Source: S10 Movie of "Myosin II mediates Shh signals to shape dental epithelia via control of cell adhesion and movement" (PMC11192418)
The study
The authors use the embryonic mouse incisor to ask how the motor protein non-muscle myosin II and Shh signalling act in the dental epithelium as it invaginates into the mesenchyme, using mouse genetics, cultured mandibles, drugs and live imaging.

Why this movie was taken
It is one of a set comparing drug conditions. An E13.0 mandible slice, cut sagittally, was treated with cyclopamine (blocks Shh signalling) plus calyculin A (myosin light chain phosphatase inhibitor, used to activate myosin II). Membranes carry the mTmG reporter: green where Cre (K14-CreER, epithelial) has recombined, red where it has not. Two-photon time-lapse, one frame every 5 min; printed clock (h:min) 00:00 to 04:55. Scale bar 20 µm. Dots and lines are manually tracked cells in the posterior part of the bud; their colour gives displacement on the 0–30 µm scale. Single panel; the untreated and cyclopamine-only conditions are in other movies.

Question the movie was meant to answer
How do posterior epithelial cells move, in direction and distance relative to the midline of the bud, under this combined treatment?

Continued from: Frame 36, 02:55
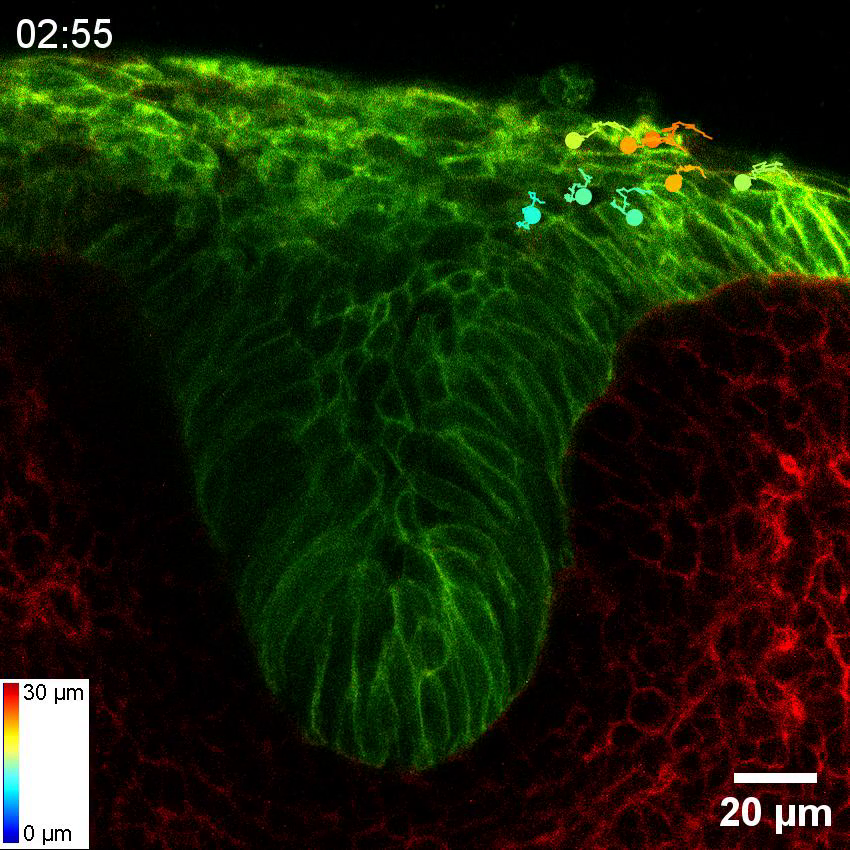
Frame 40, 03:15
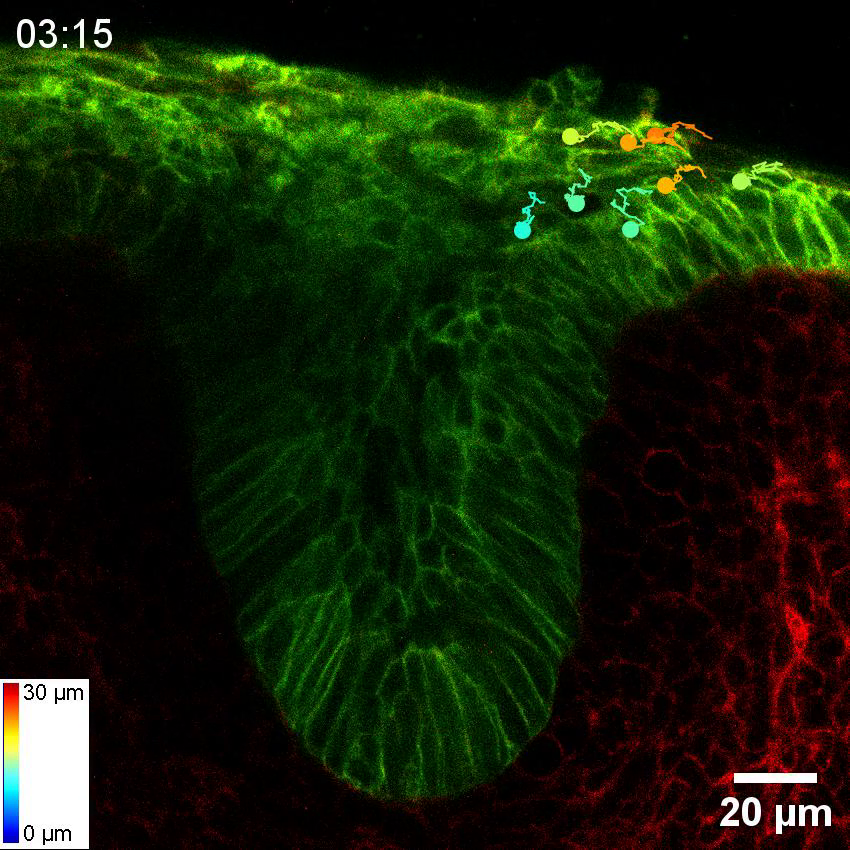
The deeper posterior epithelium reverses its retreat and moves inward and down, while most of the superficial layer stalls. The cell nearest the bud moves about 2 µm toward the midline and over 3 µm deeper. Its neighbour moves about 1.5 µm each way, and the shoulder cell first slips outward, then turns inward as it sinks 3 µm. Of the outer cells, only the orange-tracked deeper one gains clearly, by nearly 2 µm. The image at 03:05 repeats 03:00, so much of the return falls in an unseen gap of up to ten minutes.

The return mirrors the previous retreat. The columnar layer and mesenchymal edge also come back inward, by about 3 µm, so the inward part of the neck cells' motion may be a restored section plane. Their sinking is harder to dismiss, because the adjacent mesenchymal ledge rises about 2 µm; uneven tension or tissue settling into the neck could cause it.

The bud tip lies 8–9 µm deeper, nearly all by 03:10, and the lower bud is broader. Mesenchymal and epithelial outlines are replaced over the same steps, so a section through a fuller part of the bud is likelier than such rapid invagination. Rounded surface bodies persist, still fitting shed cells.

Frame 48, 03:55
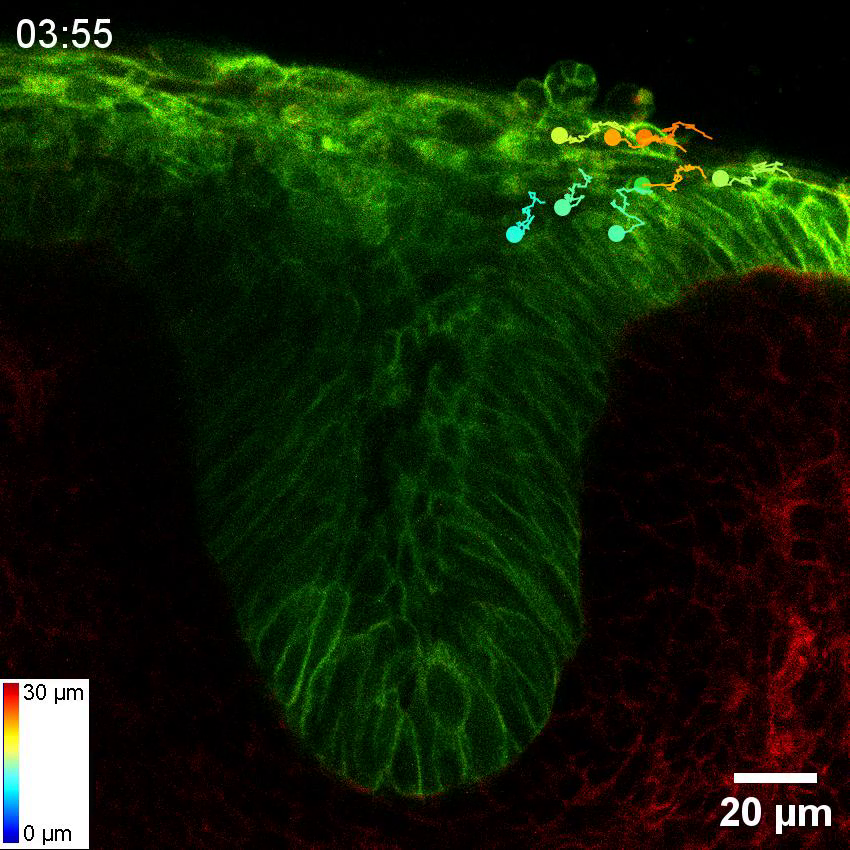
The whole posterior epithelium now advances together toward the bud midline, its most coordinated run since 01:00. All eight tracked cells gain ground: nearly 6 µm for the orange-tracked deeper cell, mostly by 03:30, about 5 µm for the outermost, which stalls after 03:40, and roughly 3–4 µm for most others. The cell nearest the bud gains under 2 µm, mainly in the last step. The adjacent mesenchymal ledge does not travel inward with them, so slice drift is an unlikely cause.

Because outer cells outpace those at the neck, the tissue between them is shortening or crowding. Calyculin-driven tension could cause this, and earlier bursts were partly lost, so it may not hold. The three neck-side cells sink only about 1 µm, and the bud tip stays level without clear neck narrowing: inward travel is not producing visible invagination.

A rounded outline appears among the basal cells at the tip, but surrounding outlines also change, so mitotic rounding is unconfirmed. The surface bodies round up further, fitting cell shedding. The orange-tracked dot's switch to green is probably annotation.

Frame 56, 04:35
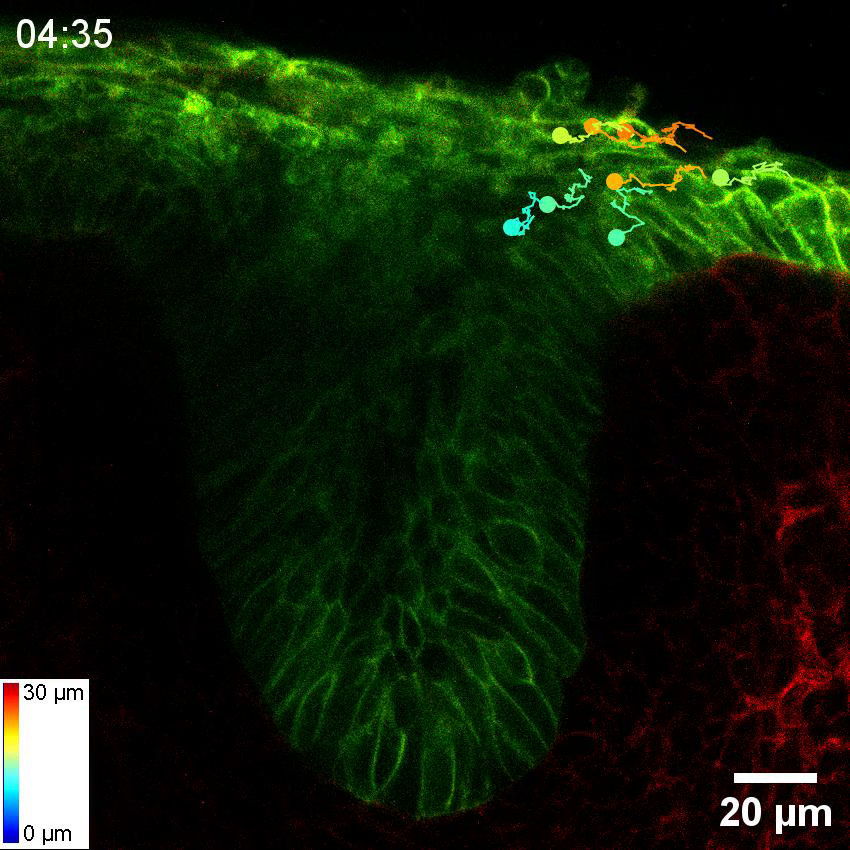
The posterior epithelium holds the ground won by 03:55, but now only some cells advance, so tissue shortens in one place and stretches in another. The two rear superficial cells gain nearly 5 µm toward the midline and the orange-tracked deeper cell over 6 µm, mostly around 04:00–04:10 and 04:20–04:30. The leading superficial and outermost cells make no net gain. The rear cells therefore close on the leader, while the gap behind the orange-tracked cell widens. That cell now lies directly above the shoulder cell, whose inward position is unchanged. They are about 14 µm apart in depth, so this is good evidence for layers sliding past each other rather than for direct neighbour exchange. Calyculin-driven tension could power this, but myosin is not shown.

Several epithelial cells round up. The orange-tracked cell acquires a round outline by 04:15–04:20, another outline rounds beneath the outermost cell at 04:25, and a cell in the posterior flank turns from oval to round, about 12 µm across, between 04:25 and 04:35. Mitotic rounding is plausible, but no daughters appear, and the rounded tip cell also leaves no identifiable pair.

Near the neck, one cell gains over 3 µm, yet the closest gains only about 1 µm. The tip appears 4–5 µm deeper while the mesenchymal ledge rises 3 µm; changed outlines make refocusing likelier than invagination.

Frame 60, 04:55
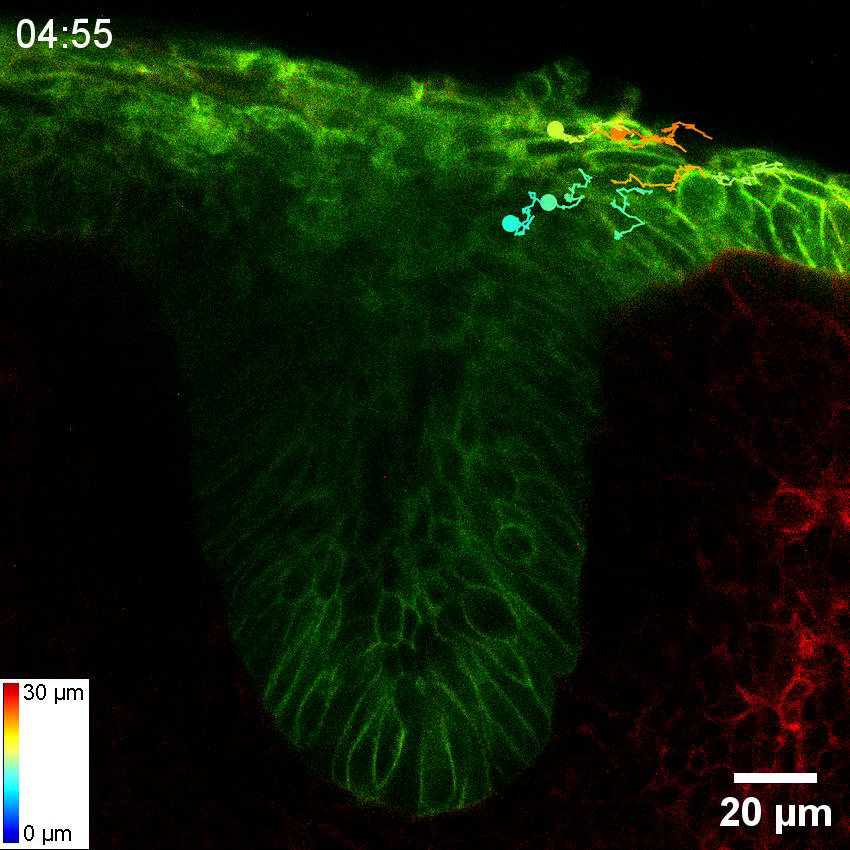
Posterior epithelium ends the recording with its midline-ward gains retained, even though travel has nearly stopped. The leading superficial cell edges about 1 µm inward and toward the oral surface, the rearmost superficial cell creeps inward by nearly 2 µm, and the outermost stays put until its track ends. The two neck-side cells still tracked move about 1 µm or less. Three other tracks end, so those cells cannot be judged.

The finished paths run about 17–24 µm toward the midline in outer cells, but only about 9–13 µm, obliquely inward and down, near the neck; the shoulder cell's path is more down than inward. Calyculin-driven contractility may enable this net convergence. In the companion slice given cyclopamine alone, cells wander with little net inward travel and the two nearest the midline end farther from it, which fits a rescue, though only one slice of each is shown.

Beneath the outermost cell, an epithelial cell about 11–12 µm across rounds up from 04:45–04:50, probably entering mitosis. In the posterior flank, the round cell shrinks from about 12 to 8 µm across by 04:55 while a second rounded outline opens just below it. This could be a change of plane, and neither cell visibly divides. The bud tip holds level, so no further invagination is evident.

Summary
The E13.0 incisor bud is a pocket of K14-lineage epithelium pressed into mesenchyme, with columnar basal cells around looser suprabasal and flattened superficial layers. In molar buds, suprabasal cells intercalate toward the midline, narrowing the neck (PMC4784948), and Shh drives that rearrangement (PMC4760321). Here Shh signalling was blocked while calyculin was used to activate myosin II.

The posterior epithelium converged in stops and starts. It shifted inward by 00:15, partly slipped back by 00:35, then advanced at 00:40–01:00. From 01:25 to 03:15 outer cells crept in another 2–6 µm with reversals, while neck cells sank without net inward gain. Their outward swing (02:55) and return (03:15) coincided with changes of section plane. A coordinated advance to 03:55 was largely kept, and movement nearly stopped by 04:55. Images repeat at 01:10–01:20, 01:25–01:30 and 03:00–03:05, so pauses there are not biological.

The bud tip ends about 15 µm deeper and the upper body about 10 µm narrower. Most deepening came in four quick steps (00:25–00:40, 01:40–01:55, 02:55–03:10, 04:10–04:30), several with changed outlines, separated by slow shallowing. Real elongation may contribute, but its size is uncertain.

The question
Posterior epithelial cells move toward the bud midline: all eight tracked cells end closer to it than they began. Outer and superficial cells travel about 17–24 µm, nearly parallel to the oral surface. The three neck-side cells cover about 9–13 µm, obliquely inward and down into the bud. The 00:00 and 04:55 frames show this best, while 00:35, 01:50 and 02:55 show the hesitations; some tracks end before the last frame.

The companion movies put this in context. With vehicle, most tracked cells travel about 14–28 µm toward the midline. With cyclopamine alone, eight of nine tracks total only about 4–12 µm, wandering, and the two nearest the midline drift away from it; one superficial cell reaches about 15 µm. The combined treatment therefore looks close to the control, consistent with calyculin restoring movement. But there is one slice per condition, this bud starts deeper than the other two, and myosin activity is not shown.

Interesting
1. Layers slide past one another. The orange-tracked deeper cell starts about 13 µm behind a shoulder cell and ends directly above it (around 04:35), about 14 µm away in depth. Shear between layers is therefore likelier than direct exchange of neighbours, although changes of section plane add uncertainty. Mosaic labelling and 3D tracking would distinguish them.

2. Several epithelial cells are rounded between 04:15 and 04:55, including one beneath the outermost track and one in the posterior flank, yet no division was identified. Calyculin might delay mitotic exit, which needs PP1 and PP2A to be reactivated (PMC4852720), or raised cortical tension might round cells. However, large rounded cells also appear in the cyclopamine-only slice, so ordinary mitosis may suffice. Confidence in a drug effect is low. Phospho-histone H3 staining, a chromatin reporter and a more selective myosin activation would test this.

3. Rounded bodies sit on the posterior oral surface above the converging cells, blurred at 00:25, sharp by 00:50 and persisting to 04:55. They could be shed normally, extruded by crowding, or drug-induced blebs. Because they precede most of the convergence, and smaller or fewer such bodies also appear in both companion slices without calyculin, ordinary shedding seems likeliest; any excess caused by crowding or drug is a guess. Cleaved caspase-3 staining and counts across conditions, including blebbistatin, would help.

